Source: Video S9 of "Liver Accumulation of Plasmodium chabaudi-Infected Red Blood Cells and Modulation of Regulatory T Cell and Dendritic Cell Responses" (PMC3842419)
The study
The authors infect mice with the rodent malaria parasite Plasmodium chabaudi chabaudi AS and use intravital microscopy, with other assays, to study infected red blood cells and immune cells in the liver.

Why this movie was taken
It is the day-21 part of a series on regulatory T cells (Tregs) in the liver, alongside uninfected controls and day 7 of infection. Foxp3-GFP mice, whose Tregs are green, were infected intraperitoneally. On day 21 a liver lobe was surgically exposed in the anaesthetised mouse and imaged by spinning disk confocal microscopy (20X objective, z-stacks of 7 to 10 planes 2 µm apart). Left panel: the fluorescence video. Right panel: a computer representation of the same field, with Tregs as green dots and their tracks as red lines. Blood vessels are not labelled; the faint green background is hepatocyte fluorescence, which outlines them. Grid squares are 20×20 µm. The printed clock runs from 0.00 to 29.64 min over 79 frames, about 23 s apart.

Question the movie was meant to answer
How are Tregs distributed in the liver on day 21 of infection, and how, if at all, do they move?

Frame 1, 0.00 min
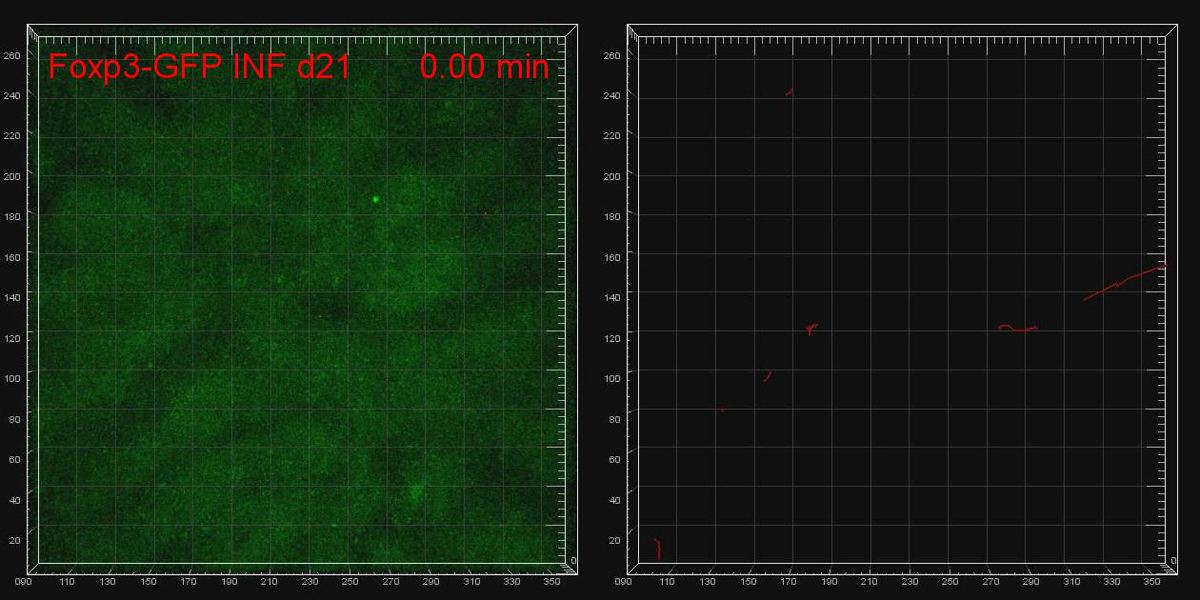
This is living mouse liver: plates of hepatocytes, separated by sinusoids, the leaky capillaries where blood meets Kupffer cells and patrolling lymphocytes. Hepatocyte autofluorescence fills most of the field, and the dimmer bands running between the patches are probably vessels, though they are not labelled and their edges are blurred. Tregs express Foxp3, so GFP reports their identity. From other work, they restrain effector T cells through IL-10, CTLA-4 and IL-2 consumption, limiting tissue damage but potentially slowing parasite clearance. In P. chabaudi AS infection, day 21 usually falls after the acute parasitaemia peak, so the movie probes whether Tregs remain in the liver then, and whether they crawl, stay arrested or pass with the blood.

At this moment Tregs look sparse. One compact bright spot, only about 4 µm across, stands out beside a hepatocyte patch; it could be a Treg partly in focus, but it has no matching track or dot, so its identity is uncertain. Fainter specks barely exceed background. The tracks are already drawn before any dot appears, so they summarise later movement: about seven, mostly under 20 µm and scattered, with one path of roughly 45 µm reaching the field's edge. That predicts few Tregs, mostly confined or briefly seen, and one travelling farther.

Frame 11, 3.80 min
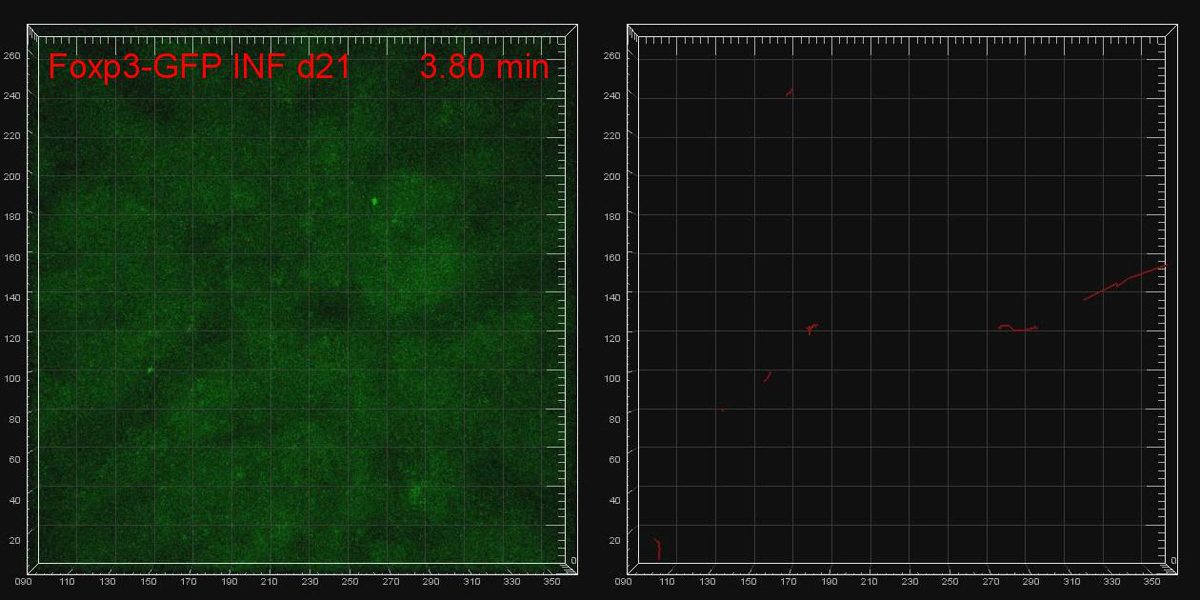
A Treg probably grazed the field's edge during this interval: a much brighter Foxp3-GFP body, about 8 µm tall and cut off by the border, is there at 1.90 min but absent 23 s before and 23 s after. Its lymphocyte-like size and brightness show what an in-focus Treg should look like here. It sits where the longest track meets the border, but no dot marks it, so I can't say whether it is the cell that made that track. A stay under about 46 s fits a cell carried or slipping along a sinusoid with the blood and slowing only briefly; a crawling cell clipping the edge, or a change in depth, could look the same.

The compact spot beside the hepatocyte patch stays put to within 1–2 µm, as does a fainter one elsewhere. Both are undersized and untracked, so my earlier suggestion of a partly focused Treg now looks less likely; autofluorescent granules, perhaps inside Kupffer cells, are a better guess. No Treg has yet settled inside the field.

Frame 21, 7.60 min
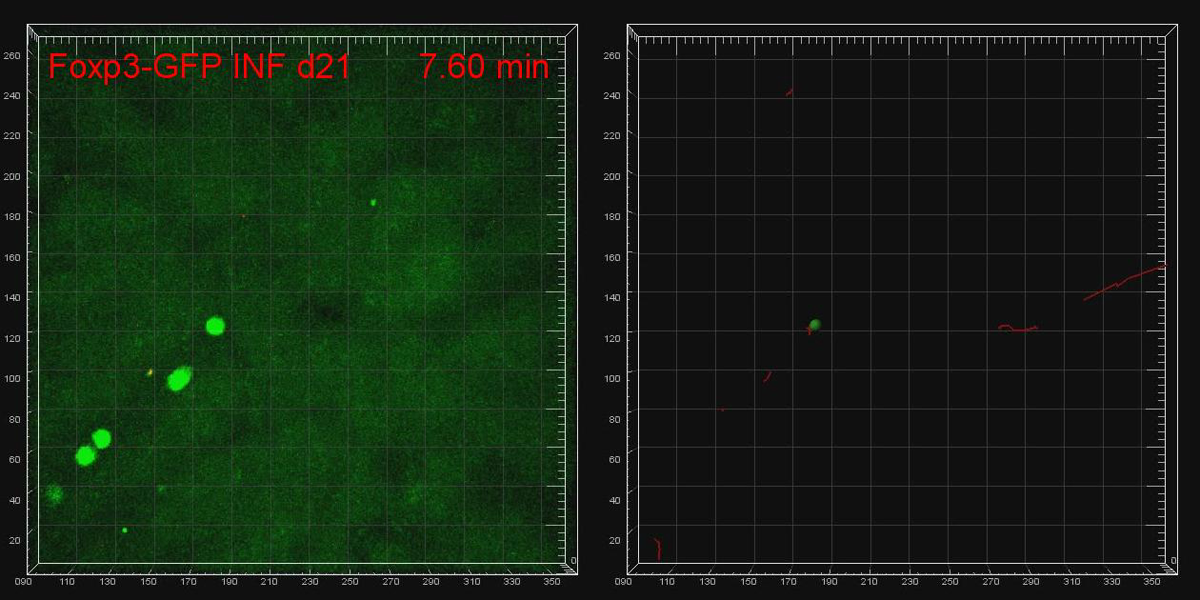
Foxp3-GFP Tregs, or perhaps just one, are now moving through the liver, probably along a sinusoid. Four bright bodies, mostly about 10 µm wide, are strung over some 90 µm roughly parallel to a dim band between hepatocyte patches, and all are absent at 7.22 min. Arrival within 23 s is far too fast for crawling (about 1.5–10 µm/min for CD8 T cells in mouse liver [PMC9580869]) to have covered that length, so blood flow probably carried them. They could be a convoy, or one cell caught repeatedly as successive z-planes were acquired; one body is drawn out to about 14 µm along the row, as a cell displaced during acquisition would be. The single marked dot cannot decide between these.

Just before, a fainter, probably deeper Treg entered at the near corner and advanced about 4 µm in 23 s, a crawling pace, then vanished by 7.22 min. The dim body trailing the row, about 25 µm farther on, may be that cell. Tracks therefore probably undercount passages, weakening my prediction of few Tregs. Both stationary specks intermittently show a second-channel signal, supporting autofluorescence.

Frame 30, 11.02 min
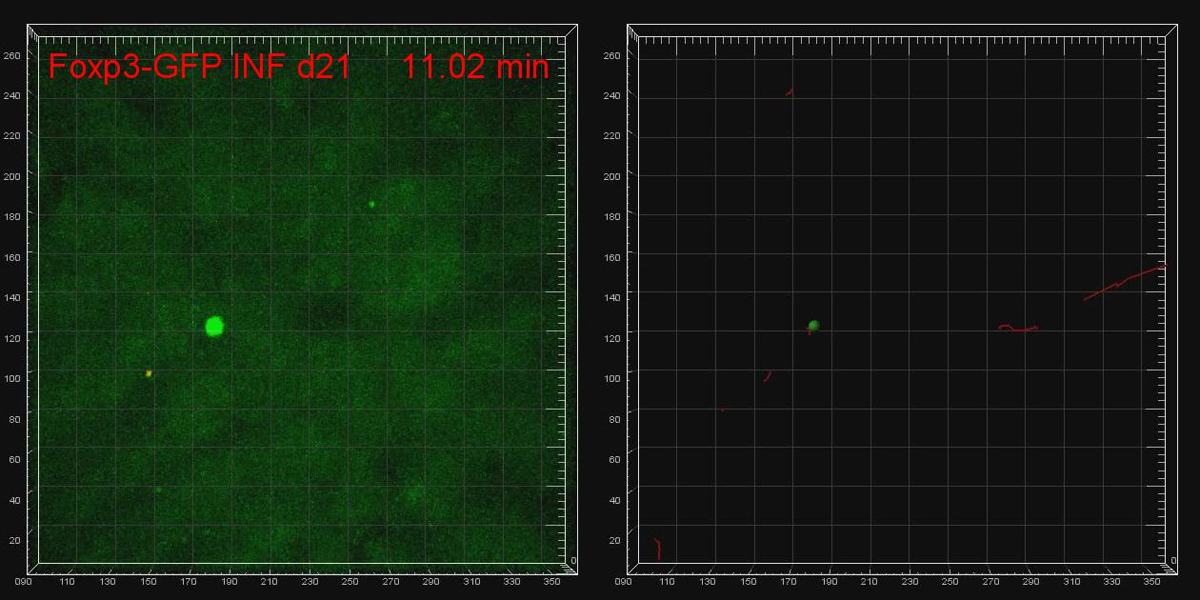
A single Foxp3-GFP Treg has now arrested, probably against a sinusoid wall: the leading body of the row stays within about 1–2 µm of its position for 3.4 min, still roughly 10 µm wide and rounded. A crawling T cell would usually have elongated and moved on by several µm to tens of µm. Firm adhesion, for example LFA-1 on ICAM-1, or simple lodging in a narrow capillary could hold it; contact with a Kupffer cell is also possible, but none of these is labelled.

The other bodies, including the dim trailing one, are all gone by 7.98 min, so the row existed at one time point only. That now favours one cell caught several times during a single z-stack as it was swept along in steps, then stopped at the head of the row. If so, my remark that tracks undercount passages was too strong. A convoy whose other members were washed away remains possible.

A dim body elsewhere appears only at 7.98 min, perhaps a deeper Treg passing. No second Treg settles, so occupancy is low, and the one resident is stationary.

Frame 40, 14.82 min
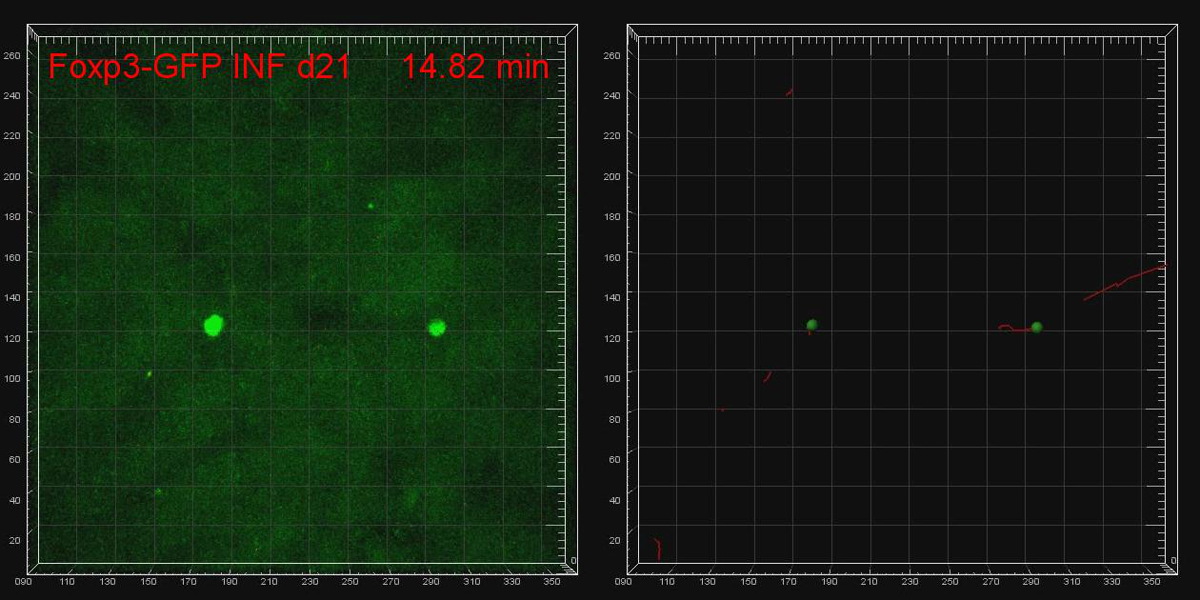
A second Treg enters at the border at 13.68 min and crosses about 70 µm of liver in 68 s, without tracking back, towards the region of the arrested cell. At about 60–70 µm/min on average it far outpaces T-cell crawling in liver, yet blood running freely through a sinusoid would usually clear such a field within seconds, so it is neither migrating in the usual way nor simply flowing. It probably slides or rolls along a sinusoid, pushed by blood while weak adhesion or a tight lumen holds it back; brief stops between faster hops would average the same.

It is rounded and about 8–10 µm across at 14.06 and 14.82 min, but at 14.44 min it is drawn out to about 15 µm along its path. That could be a cell squeezed through a narrow lumen, or one displaced while its z-planes were being acquired. It follows the longest track, so that path belongs to this cell, not the one at 1.90 min; it has now reached the next, roughly 20 µm track. One Treg therefore probably made both, so tracks overcount cells.

The first Treg remains arrested, now for over 7 min, with only slight reshaping, consistent with sustained adhesion or lodging.

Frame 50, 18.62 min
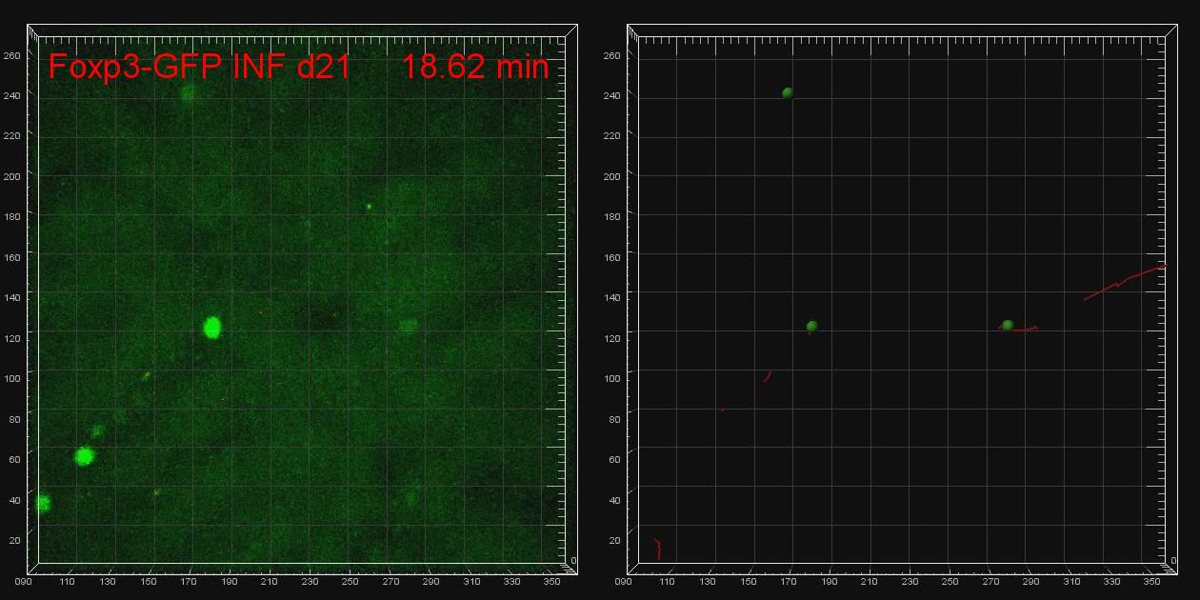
The second Treg stops, then probably crawls. It holds its place until 16.34 min, about 1.5 min, then advances some 13 µm in the next 1.5 min, and slows again. Roughly 8–9 µm/min lies within the range reported for T cells crawling in mouse liver [PMC9580869], so passive carriage no longer describes its whole journey. Firmer adhesion probably let it grip the sinusoid wall and use its own actin, though slow slipping remains possible. It begins to dim while still paused and fades further as it goes, while the arrested Treg stays bright and the nearest-sized changes in the stationary specks are far smaller. It is therefore probably leaving the imaged depth rather than the whole field defocusing.

The arrested Treg has now held its place for 11 min. A third, dim Treg has appeared in another area by 16.72 min and barely moves.

At 18.62 min, two bright and at least two faint bodies, absent 23 s earlier, line up over about 60 µm, pointing toward the arrested cell. This resembles the earlier row, suggesting a reused sinusoid and, probably, one blood-borne Treg caught at successive z-planes. Its direction is not resolved.

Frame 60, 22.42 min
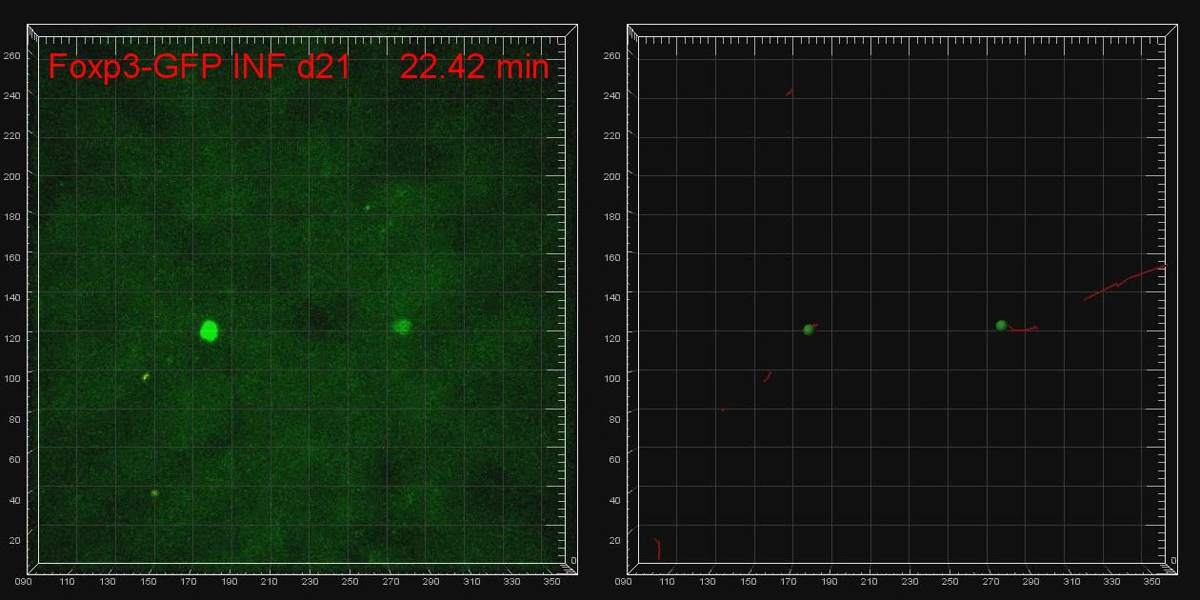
The newly arrived Treg probably travels along its vessel toward the arrested Treg, is held up briefly, then leaves. At 19.00 min the row is gone and one bright, round body about 10 µm wide lies about 35 µm short of the arrested cell; if it is the same cell, it netted at least 55 µm from the leading bright body in 23 s, flow-driven rather than crawling. In the next 23 s it advances only about 5 µm, and by 19.76 min it has vanished. Such a short hold fits transient adhesion or a tight passage that gave way. Whether it passed its neighbour, took a branch or changed depth was not seen. At 19.00–19.38 min four Tregs are in view together, the most so far.

The second Treg has nearly stopped, moving only about 3 µm in 3.8 min, so its probable crawl was a short phase before arrest. It brightens again, which supports a change in depth rather than GFP loss. The first Treg shifts less than 2 µm, and the stationary specks drift by nearly as much, so the tissue probably moved and the cell stayed held, nearly 15 min in place. The dim third Treg holds until 22.04 min, then disappears, by detaching or leaving focus.

Tregs here therefore seem to alternate between fast passage and stops that last from under a minute to many minutes.

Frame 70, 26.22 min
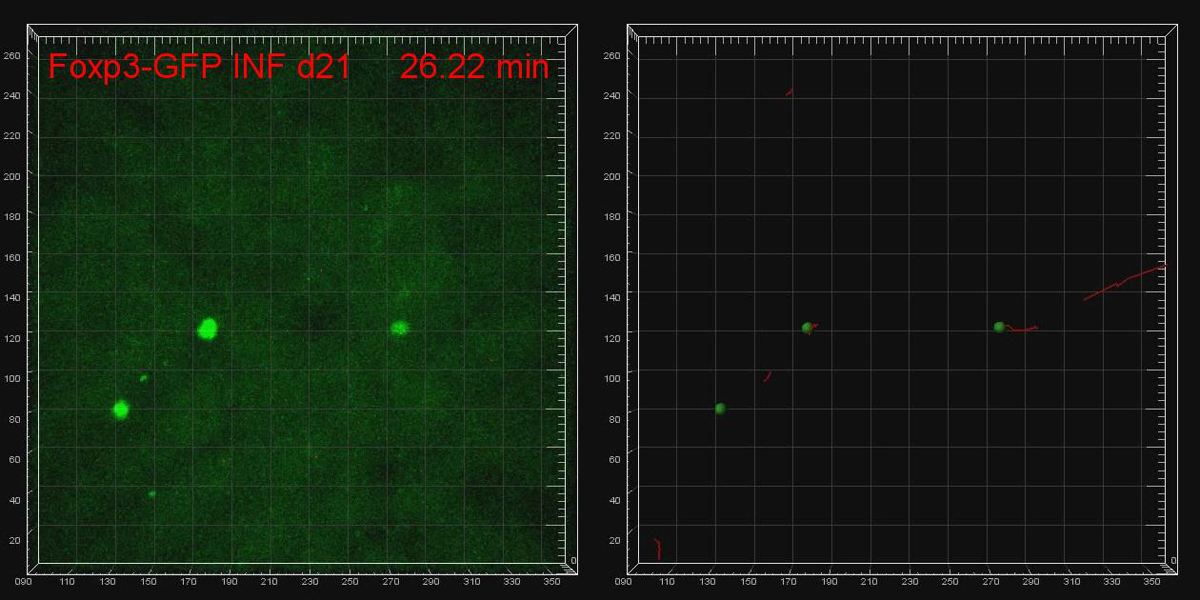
A newly arrived Foxp3-GFP Treg has arrested, probably caught from sinusoidal blood. Nothing is there at 22.42 min; at 22.80 min a faint body lies within about 3 µm of the spot, and by 23.18 min the cell is bright, round and about 60 µm from the first Treg, then holds to within 1 µm for 3 min. The faint first appearance means it may have come up from a deeper vessel over some 20–40 s, or stopped there partway through a z-stack; no sideways approach was seen. The other Tregs stay steady, which rules out a refocus of the whole field. Its nearly point-like track suggests the arrest will last.

The first Treg, now in place for over 18 min, tilts and reshapes slightly without advancing. Small changes in outline hint at active cortical actin in a tethered cell, though blood tugging on it would look similar. The second Treg also stays put.

With three stopped at once, about 60–150 µm apart, occupancy is higher than I described at 11.02 min, yet they have not gathered at one focus. Separate holding sites seem likely, perhaps endothelium or Kupffer cells presenting antigen, but neither is labelled and suppression is not visible.

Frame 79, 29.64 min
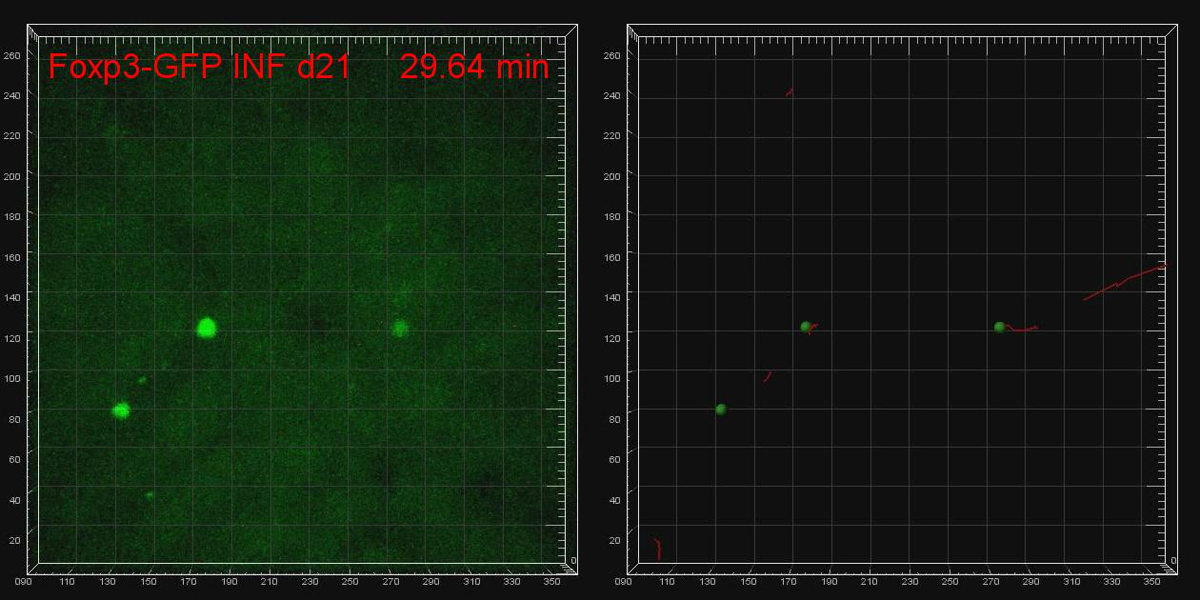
All three Tregs stay arrested to the end of the recording, so holding at separate sites now outweighs travel. The first has stayed within about one cell width for some 22 min, the second has barely moved for 11 min, and the latest arrival has held for over 6 min, as its point-like track predicted. If they sit in perfused sinusoids, blood flow has not dislodged them, which favours firm adhesion or tight lodging over slow rolling. The first Treg rounds up slightly from its tilted shape without advancing, so any cortical activity is not producing crawling.

The second Treg dims by about a third without moving sideways. The hepatocyte background and the stationary specks fade too, one speck almost completely, so bleaching or slight focus drift could explain this loss. They do not explain its earlier, much deeper dimming and recovery, which the specks did not share. No clear new passage is seen.

On day 21, then, this field holds few, dispersed Tregs that alternate between brief, probably flow-driven transit and long arrest, with little crawling. Whether they are suppressing neighbours cannot be judged here.

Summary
The liver's sinusoids bring blood close to endothelium and Kupffer cells, giving lymphocytes a chance to adhere. Foxp3-GFP marks Tregs here; the vessels are only inferred.

The field is almost empty at first, apart from a visitor at its border (1.90 min only). Between 7.22 and 7.60 min a row of bodies appears, probably one blood-borne Treg caught at successive z-planes, and its leading cell stays for 22 min. A second Treg enters at 13.68 min, crosses about 70 µm in 68 s, halts for about 1.5 min, crawls or slips about 13 µm at 16.34–17.86 min, then stops. A dim third Treg stays from 16.72 to 22.04 min. Another row appears at 18.62 min; its probable cell is held for only 23–68 s before vanishing. A further Treg shows faintly at 22.80 min, is bright by 23.18 min and holds to the end.

Autofluorescent specks share most of the first Treg's slow drift, so its arrest is stricter than its track suggests; the second Treg's advance exceeds that drift.

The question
On day 21 this field contains few Tregs, usually zero to three and briefly four at a time, spread singly without clusters. They mostly alternate between brief, probably flow-driven passage and long arrest, with at most one short crawl. The frames from 7.60 to 29.64 min show the first arrest, 13.68–14.82 min the fast transit, 14.82–18.62 min the stop and slow advance, 19.00–19.76 min a brief hold, and 23.18–29.64 min three residents together.

The companion recordings give context. The day-7 field, of similar width, has four to eight tracked Tregs at a time, often elongated, on tracks no longer than about 15 µm. The uninfected field, larger, has one to three, rounded and mostly still, with one late shift of about 30 µm. Day 21 here looks closer to uninfected than to day 7.

The movie answers the question partly. Local distribution and arrest are clear, but vessels are unlabelled, 23 s sampling blurs rapid travel, and depth changes can hide cells. One field per condition cannot establish an infection effect.

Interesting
1. Tregs may reuse the same sinusoids. Both rows follow a similar line, and the last arrival stops within about one cell width of it. The 1.90 min visitor and the second Treg also meet the border within about 3 µm of each other. This could reflect favoured routes or adhesive segments; confidence is moderate for the route, low for adhesion. Label the lumen and Kupffer cells, then block LFA-1 or ICAM-1 acutely.

2. The second Treg goes from about 60–70 µm/min to a full stop, then advances at about 8–9 µm/min before stopping again. This resembles capture, arrest and then crawling, as imaging has shown for effector T cells in liver, which dock and then crawl along sinusoids [PMC7527534]. The order is clear, the mechanism uncertain. Faster imaging with labelled flow and an actin inhibitor, given to transferred Tregs, would separate crawling from slipping.

3. Small stationary specks emit intermittently in a second channel, where the first Treg never does. This suggests autofluorescent granules, perhaps lipofuscin or phagocytosed debris in Kupffer cells. The day-7 field has many more two-channel granules, which fits a larger debris load near the parasitaemia peak but does not show it. Autofluorescence is likely, the cell type a guess. Spectral imaging with F4/80 labelling in GFP-negative infected and uninfected mice would test it.

